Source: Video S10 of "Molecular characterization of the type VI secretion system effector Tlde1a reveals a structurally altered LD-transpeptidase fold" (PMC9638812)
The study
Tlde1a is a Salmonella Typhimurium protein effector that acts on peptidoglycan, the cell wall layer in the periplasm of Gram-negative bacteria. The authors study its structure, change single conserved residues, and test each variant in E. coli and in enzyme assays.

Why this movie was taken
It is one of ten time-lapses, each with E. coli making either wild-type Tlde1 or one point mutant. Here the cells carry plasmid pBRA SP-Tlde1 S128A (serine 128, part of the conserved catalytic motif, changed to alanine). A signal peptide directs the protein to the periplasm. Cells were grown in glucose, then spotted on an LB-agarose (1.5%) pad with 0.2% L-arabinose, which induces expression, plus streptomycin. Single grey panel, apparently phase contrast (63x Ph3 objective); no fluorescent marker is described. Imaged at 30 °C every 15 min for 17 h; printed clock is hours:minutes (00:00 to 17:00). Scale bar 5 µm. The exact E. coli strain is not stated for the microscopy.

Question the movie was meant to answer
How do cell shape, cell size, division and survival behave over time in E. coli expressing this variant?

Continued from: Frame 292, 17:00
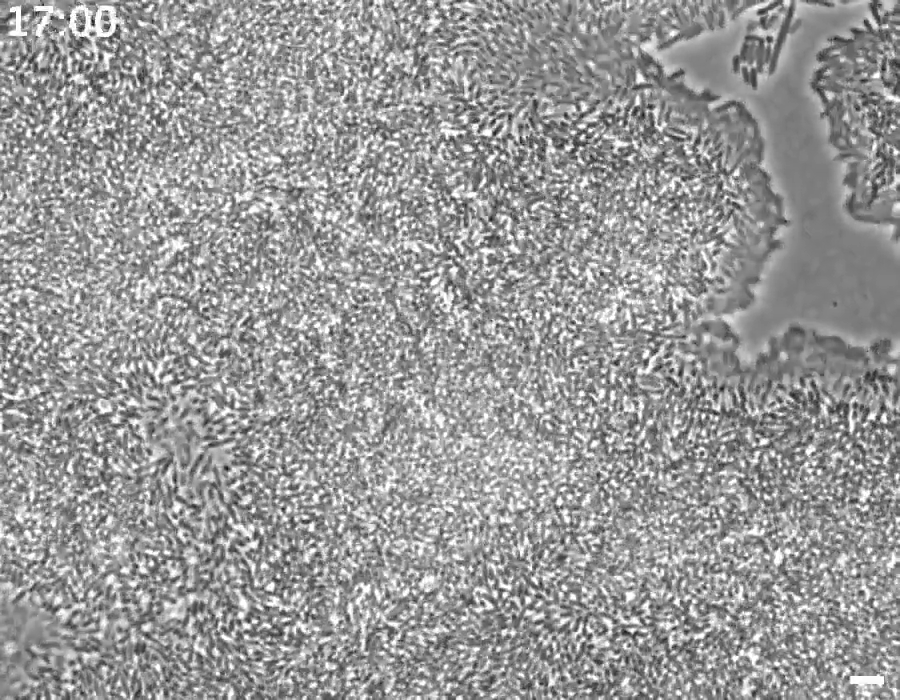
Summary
E. coli keeps its rod shape and withstands turgor by inserting crosslinked peptidoglycan along its sides and building new poles at midcell. Wild-type Tlde1 is known to trim or exchange the end of the wall's tetrapeptide stems. Here most cells making the S128A variant kept both wall processes running. Intact rods at 00:00–00:30, some finishing division, became microcolonies of about 4–14 cells by 02:45. Separated colonies then gained four- to fivefold in area by 05:00, near one doubling per hour. From 05:00 to 07:15 covered area rose only 2.6-fold as colonies collided, merged and probably layered. From about 09:30 the open fronts slowed to a few micrometres per 2.25 hours, probably through crowding and stacking, perhaps with nutrient or oxygen limits. The sheet covered about 90% of the field by 14:00, and the left channel closed around 15:30–15:45. A minority of cells stayed static or arrested, and some of these turned pale, shrank or became ghosts. No swelling or widespread lysis appeared by 17:00.

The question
Most cells keep an even-width rod shape, divide repeatedly and remain intact, so this variant shows little visible toxicity. Timing matters: wild-type cells in the companion movie grow just as fast until about 02:45, then widen, stop spreading by 05:00 and eventually swell and lyse. The informative evidence here is therefore growth from 05:00 onward, with normal rods at readable edges at 07:15 and 14:00. Cells making the catalytic-cysteine mutant C131A also fill their field, and S128A resembles them. Survival is not complete: a few cells probably die, and layering and defocus could hide others. Interior cell lengths are unreadable. Loss of catalytic activity remains an inference, because no movie shows protein level, export or enzyme activity.

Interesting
1. The upper-right cluster grows to about a dozen visible cells, stops soon after 05:00 beside open space, and then loses cells one by one: several turn grey, and one is a pale outline by 08:15. Local crowding is an unlikely cause; expression burden, streptomycin stress or residual toxicity are possible. Isolated pale rods also occur with C131A, so some death is independent of that activity. The arrest and fading are clear, their cause unknown. Tag S128A fluorescently, add a viability dye, and compare many arrested clusters with C131A and empty vector.

2. Static founders have different fates. Two short neighbouring cells never divide; one pales between 02:45 and 04:45, and both shrink. A lone cell above them stays dark and about 2.7 µm long for at least nine hours. The first two were probably dying, while the third may be dormant. Static founders also occur with wild type and C131A, so they need not reflect S128A. Track lag times with and without arabinose and streptomycin, then move static cells to fresh medium.

3. Interior cells look like short specks from about 09:30, suggesting a second layer or upright cells. In other E. coli colonies, compression drives layering under agarose (PMC4208374) and stands interior cells upright (PMC6411370). Layering is likely here; true shortening remains possible. Confocal stacks with a membrane dye would separate these, and varying agarose stiffness would test compression.

